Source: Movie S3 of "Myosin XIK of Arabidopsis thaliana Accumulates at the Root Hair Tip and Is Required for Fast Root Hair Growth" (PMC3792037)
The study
The authors compare root hairs of wild-type Arabidopsis thaliana seedlings with those of mutants lacking the class XI myosin XIK, an actin-based motor. They use live imaging of growth, actin filaments and fluorescent compartment markers, and ask where the motor itself is found. Root hairs are tubular outgrowths of root epidermal cells that elongate at one end, the tip.

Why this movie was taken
It is part of the basic description of where XIK is located in living root hairs, without drug treatment. The plants are xik-3 knockout mutants carrying YFP fused to full-length XIK, expressed from the XIK gene's own promoter. The single channel, shown in yellow, is YFP fluorescence and reports the YFP-XIK protein. Wide-field epifluorescence, one panel with several root hairs in view; images every 10 s for about 30 min (180 frames). No clock or scale bar is visible in the frames supplied.

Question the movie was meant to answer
Where is YFP-XIK within root hairs, and does its distribution change over time?

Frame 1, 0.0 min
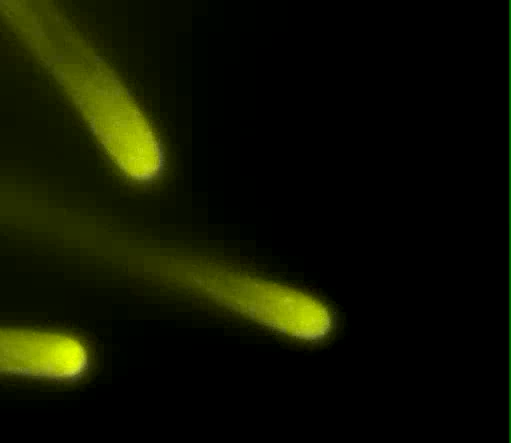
Each root hair is a single epidermal cell that lengthens only at its dome. In growing hairs generally, actin cables along the shank carry organelles and secretory vesicles toward the tip, finer actin lies near the apex, and vesicles fuse there to add membrane and wall material; a tip-high calcium gradient and ROP GTPase signalling help keep growth focused. Class XI myosins walk along actin and drive much of this transport, and hairs lacking XIK grow more slowly and end up shorter. Here YFP-XIK, made from its own promoter, is the only XIK in the xik-3 cells, so the signal shows where the motor accumulates and whether that pool stays put or fluctuates as the hairs grow.

At the start, all three hairs hold XIK most densely in the apical dome, fading back along the shank; the shortest visible hair has the most concentrated cap, while the uppermost has a longer, more gradual gradient. Probably the motor rides with vesicles gathered at the tip. However, a tip packed with cytoplasm, with a large vacuole behind it, would also look brighter in wide-field, and the dim shanks may partly lie out of focus. One frame cannot tell whether these hairs are growing.

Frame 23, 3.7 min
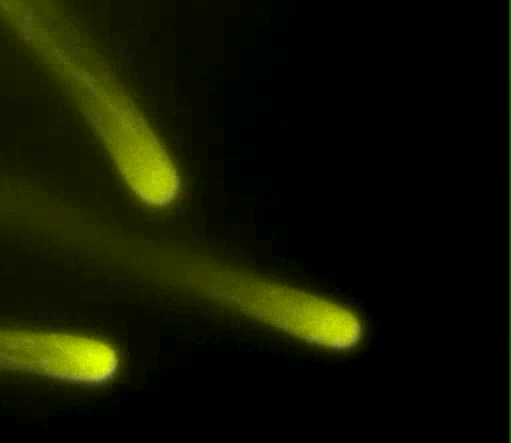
All three hairs are growing, and the XIK-rich cap moves forward with each dome. Each tip advances along its own axis by roughly two-thirds of a hair width, in different directions, so this is elongation rather than stage drift. Because the cap is not left behind in the shank, the motor pool must be continually carried forward or replenished, probably by XIK moving on actin with vesicles, though bulk cytoplasmic flow could contribute.

Behind the cap, the cytoplasm rearranges within a minute or so. Signal-poor pockets appear in the upper two hairs, most clearly around 1.2 min, when one nearly reaches the middle hair's dome and shortens its cap; the cap then lengthens again. These are probably vacuole lobes excluding XIK, although focus shifts may affect how clearly they show. They support the earlier caution that vacuole volume helps dim the shank. The uppermost hair ends with a thin lengthwise strand of XIK signal, perhaps a cytoplasmic strand containing actin cables.

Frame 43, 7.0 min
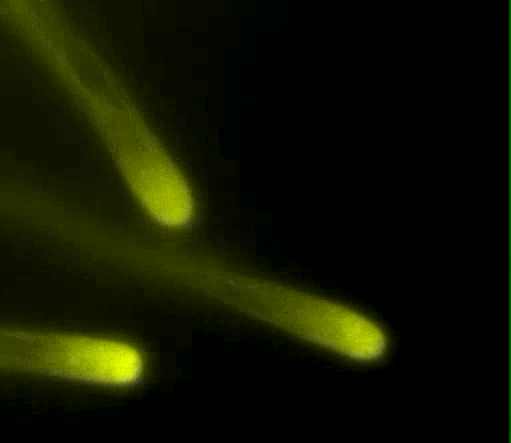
The hairs keep growing while the XIK pool in each dome varies, so the cap is a persistent feature whose contents probably turn over. All three tips advance by a little over half a hair width, close to their earlier pace. Around 5.0 to 5.4 min all three domes dim together with the background, so part of that dip is illumination or display scaling rather than motor leaving. The middle hair nevertheless loses about an eighth of its apical XIK relative to the uppermost hair between about 4.4 and 5.9 min and regains most of it by 7.0 min, yet its tip shows no obvious pause. The lowest hair meanwhile keeps its cap, drawn closer to the extreme tip by 5.4 min. Probably the balance between motor arriving on actin and motor leaving with returning cytoplasm shifts somewhat separately in each cell, although slight focus changes could contribute.

Vacuole movement probably reshapes the rear of the cap. In the lowest hair a pocket lacking XIK appears behind the dome at 6.5 min and is gone by 7.0 min. The uppermost hair's shank now has an elongated pocket edged by thin XIK-containing cytoplasm, while its dome stays filled.

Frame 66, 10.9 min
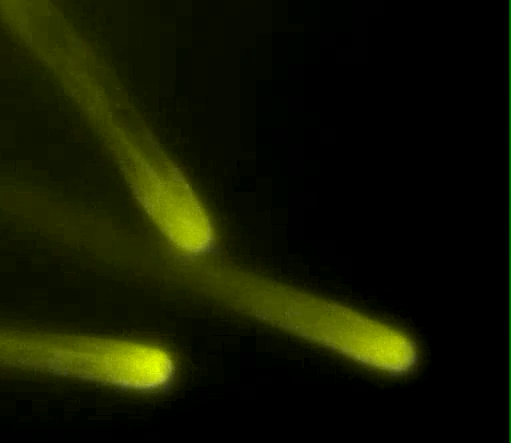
All three hairs keep elongating at about their earlier pace, each tip advancing roughly two-thirds of a hair width, while the XIK cap is remodelled within a minute or so without leaving the dome. In the lowest hair, XIK tightens into the apex by 8.4 min, spreads back through a longer cap by 9.1 min, and is concentrated near the tip again at 10.2 min. Such loosening and tightening fits a motor pool that is continually exchanged, although cytoplasmic flow or small focus shifts could contribute, and growth shows no obvious matching pause.

Behind the domes, vacuole lobes probably keep reshaping the cytoplasm. The middle hair's cap is short at 8.4 min, with a signal-poor region behind it, then grades farther into the shank by 10.9 min. In the uppermost hair, the cap now tapers into XIK-containing cytoplasm along one side, beside a dimmer pocket. Lengthwise streaks in the lowest shank may be cytoplasmic strands carrying actin cables, but actin is unlabelled here.

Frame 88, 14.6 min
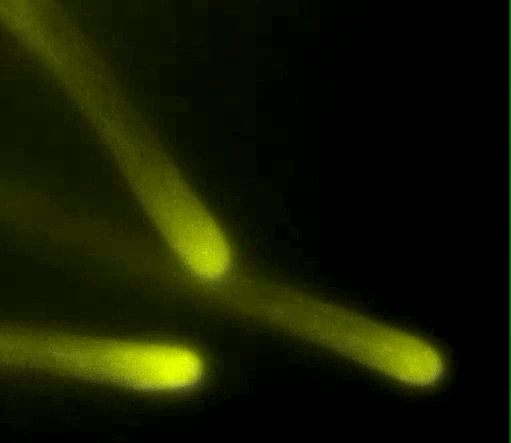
All three hairs keep extending at their earlier pace, each tip gaining a little over half a hair width, while vacuole lobes probably push toward the domes and withdraw. In the uppermost hair a pocket lacking XIK reaches the rear of the cap at 11.6 min, leaving XIK-containing cytoplasm along both sides; it is still there at 12.1 min, but by 12.7 min the region has refilled and the cap is long again. The lowest hair has a similar pocket just behind its apex at 12.1 min, gone by 12.7 min. A small focus shift may have sharpened both pockets at 12.1 min.

The middle hair follows different timing: its cap shrinks into the dome by 13.9 min, then grades backward again by 14.6 min. No tip pauses visibly during these changes. The extreme apex therefore stays supplied with XIK while the rear of the pool varies, consistent with actin-based delivery to the dome plus changing cytoplasmic volume behind it.

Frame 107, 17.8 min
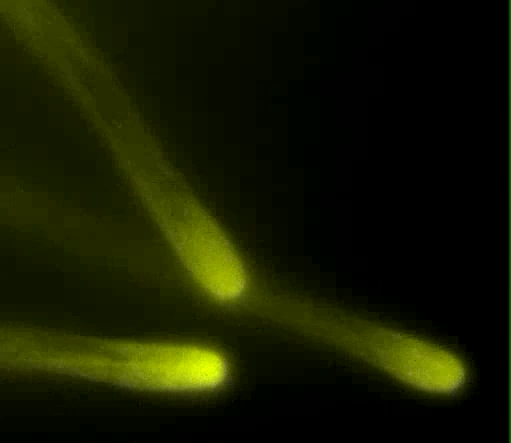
The three hairs keep elongating at their earlier pace, each tip gaining about half a hair width, and XIK stays densest in every advancing dome while the cytoplasm behind it is repartitioned. In the lowest hair, XIK draws toward the apex by 15.1 min, and at 15.6 min a dimmer region, probably a vacuole lobe, indents the rear of the cap. XIK-containing cytoplasm fills back in by 16.1 min. By 17.8 min a lengthwise strand carries XIK signal from the cap into the shank, with dimmer zones beside it. This is probably a cytoplasmic strand between vacuole lobes, the kind of route that holds actin cables in other root hairs.

The middle hair ends with a short cap that drops off fairly abruptly into a dim shank, much as at 8.4 min. Apical XIK in it and in the uppermost hair flickers from frame to frame without a lasting loss, and both tips advance steadily. The uppermost tip grows across the middle hair's blurred shank without visibly displacing it or slowing, so the two hairs probably lie at different depths.

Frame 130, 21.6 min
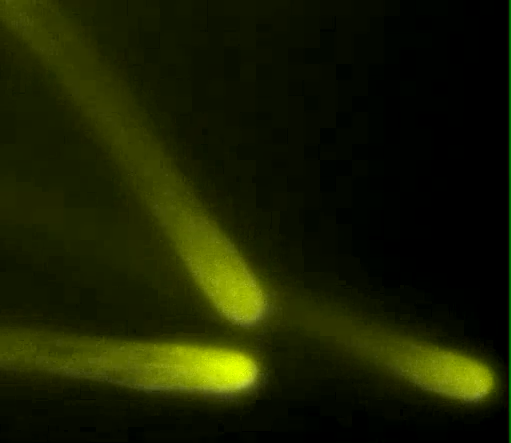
All three hairs keep elongating at a similar pace, each tip gaining a little over half a hair width, and each dome keeps its XIK-rich cap. The lowest hair's cap stays much brighter than the others, yet that hair grows no obviously faster. Growth rate therefore does not simply follow apical XIK signal, although hair depth and focus also affect brightness.

Behind the domes, the cytoplasm keeps being redistributed. In the lowest hair, XIK-containing cytoplasm fills well back into the shank by 19.8 min; a lengthwise strand stands out at 20.3 min, and by 21.6 min XIK is densest at the apex, with faint streaks trailing from the cap. The middle hair's cap thins into a strand along the shank around 19.1 min, is short at 20.9 min, then grades backward again. The uppermost hair also narrows its XIK-filled zone at 19.1 min and refills it. Vacuole movement and cytoplasmic streaming probably drive these changes, but because all three hairs dim at 19.1 min, focus or illumination may contribute there.

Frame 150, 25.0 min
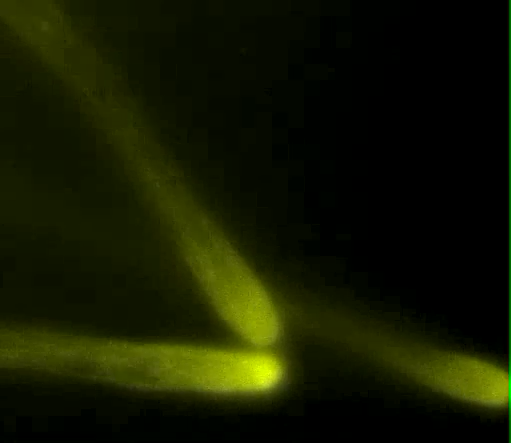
All three hairs keep carrying their XIK caps forward as they elongate, and two of them are now about to meet. The lowest and uppermost tips each gain a little over half a hair width, close to their earlier pace. By 25.0 min the uppermost tip has grown up to the lowest hair's flank, just behind its dome, leaving only a thin dim gap. The middle hair keeps pace until its apex reaches the edge of the view at about 23.5 min, after which its growth and apical XIK can no longer be fully followed.

In the lowest hair the XIK cap shortens from about 1.7 to 1.3 hair widths by 22.8 min, with lengthwise streaks behind it, lengthens again around 24 min, and is drawn into the extreme apex by 25.0 min. Small dim patches in its shank from 24.5 min are probably organelles or vacuole lobes excluding XIK. The uppermost dome becomes modestly duller by 25.0 min, but its tip-to-shank gradient keeps much the same shape and growth does not visibly pause. A small change in focus or display scaling could explain that dulling, so it is not clear evidence of motor leaving the apex.

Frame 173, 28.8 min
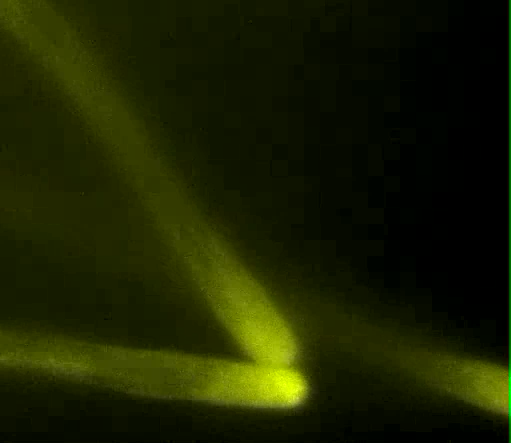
The uppermost tip meets the lowest hair and probably pushes it aside as both keep growing. In projection the tip reaches the lowest hair's flank at about 25.3 min. From about 25.7 min the lowest hair, straight and still until then, swings away from it: by 28.8 min its outer flank has moved by about a third of a hair width close behind the dome, about half as far midway along the visible shank, and little near the edge of the view. The middle hair's flank does not move with it. Drift would carry every hair equally, so the lowest hair is bending. The onset at contact and the direction favour a push, although the depths of the hairs are not known. Other experiments show that growing root hairs can deflect a flexible obstacle [PMC12886323]. Both tips continue at about their earlier pace, each gaining roughly half a hair width, with XIK still concentrated in their domes; the middle hair's apex is out of view.

In the lowest hair, a pocket lacking XIK appears behind the cap, edged by thin XIK-containing cytoplasm at 27.5 min, and is narrower and closer to the dome at 28.2 min. By 28.8 min XIK-containing cytoplasm refills the rear of the cap. This is probably another vacuole lobe advancing and withdrawing, while the apex stays supplied even as the cell is bent. The uppermost dome regains a clearer tip-high XIK gradient, though glow from the neighbouring cap may add to it.

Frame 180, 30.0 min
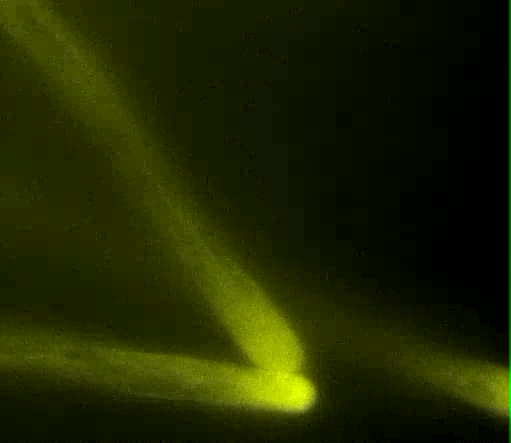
The two hairs with visible tips keep elongating at about their earlier pace, each gaining roughly a fifth of a hair width in this shorter interval, and XIK stays densest in both domes. In the lowest hair, a dim patch behind the cap gives way by 29.5 min to a tight apical cap with an indented rear, and XIK then spreads back again by 30.0 min. The uppermost hair shows a dimmer pocket behind its dome around 29.5 min that refills, probably another vacuole lobe withdrawing. The general brightening at 30.0 min includes the background, so it is not evidence of extra motor.

The lowest hair stays bent, but its established shank now barely moves; its apex gains sideways distance mainly because it grows along the tilted axis. The uppermost tip still meets or slightly overlaps its flank and has not visibly slowed, so it may be slipping over or past the bent hair.

Over 30 minutes, XIK forms a persistent apical pool that travels with growth while its rear fluctuates within a minute or so. In other work, bleached XI-K in growing tips recovers quickly, so the pool is constantly renewed, and a GFP:GUS control did not accumulate at the tip as XI-K did [PMC3432474]. That favours specific enrichment of the motor, but this movie, with no actin or inert cytoplasmic marker, cannot separate it from cytoplasmic volume.

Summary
Root hairs lengthen only at the dome. In other work, actin cables carry vesicles there and class XI myosins drive much of that transport. Here, three hairs with YFP-XIK as their only XIK elongate steadily. The lowest and uppermost tips advance roughly five hair widths in 30 min, and the middle tip keeps pace until its apex reaches the edge of the view at about 23.5 min.

XIK stays densest in each advancing dome (0.0, 7.0, 17.8, 25.0 min), so the pool is carried forward or replenished, probably by movement on actin with vesicles. The rear of the pool changes within a minute or so. Caps tighten and lengthen (8.4 to 10.2 min), and pockets lacking XIK, probably vacuole lobes, approach the domes and withdraw (11.6 to 12.7 and 27.5 to 28.8 min). These changes differ between hairs, and no tip visibly pauses. At about 25.3 min the uppermost tip meets the lowest hair, which then bends away by about a third of a hair width by 28.8 min.

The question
YFP-XIK is concentrated in the apical dome of all three growing hairs and fades back along the shank, where it sometimes follows lengthwise strands (17.8 min). This tip-high pattern persists, moving with growth (0.0, 7.0, 17.8 and 30.0 min), while the length of the pool fluctuates: the lowest hair's cap is about one hair width long near 12.1 min and about 1.7 by 14.6 min. Some dimming is shared by all hairs and the background (5.0 to 5.4 min) and does not report motor.

The movie answers clearly where XIK signal accumulates and that its distribution changes. It answers only partly whether XIK is specifically enriched, because thicker cytoplasm at the tip, vacuoles and focus also affect wide-field brightness. In other work a GFP:GUS control lacked the tip accumulation seen with XI-K, and bleached apical XI-K recovered quickly [PMC3432474]. In the paper's companion latrunculin B movie, XIK in one hair leaves the apex within about two minutes. Both favour an actin-dependent, renewed pool. This movie does not show which structures XIK is bound to.

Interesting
1. All three hairs grow at similar rates although the lowest has a much brighter cap. Apical XIK may exceed what growth requires, or total signal may not report active motor. The matching rates are clear; the interpretation is tentative, since depth and focus also affect brightness. Confocal ratio imaging with an inert cytoplasmic marker, across lines with graded XIK levels, would test it.

2. Pockets lacking XIK repeatedly approach a dome and retreat without halting growth. Vacuole lobes are probably pushing into the apical cytoplasm: in the companion latrunculin B movie, a vacuole-like compartment visible in transmitted light settles in the dome exactly where XIK is missing, and growth nearly stops. Actin may therefore normally hold the lobes back. I am fairly confident of the lobes and less so of the restraint, since that is one hair and focus was reset. A vacuole-membrane marker imaged with YFP-XIK, with and without latrunculin, would test both.

3. One growing hair probably bends another. The lowest hair is still until contact, then swings away from the uppermost tip, most near its dome and little near the edge of the view, while the middle hair does not move; the middle hair's shank was crossed earlier without deflection (17.8 min), probably at another depth. Both tips keep growing and keep their XIK caps. The bending is clear and the push is likely, with depth unknown. Confocal z-stacks with a wall stain would test contact, and comparing apical XIK before and after contact would show whether mechanical load affects the motor pool.

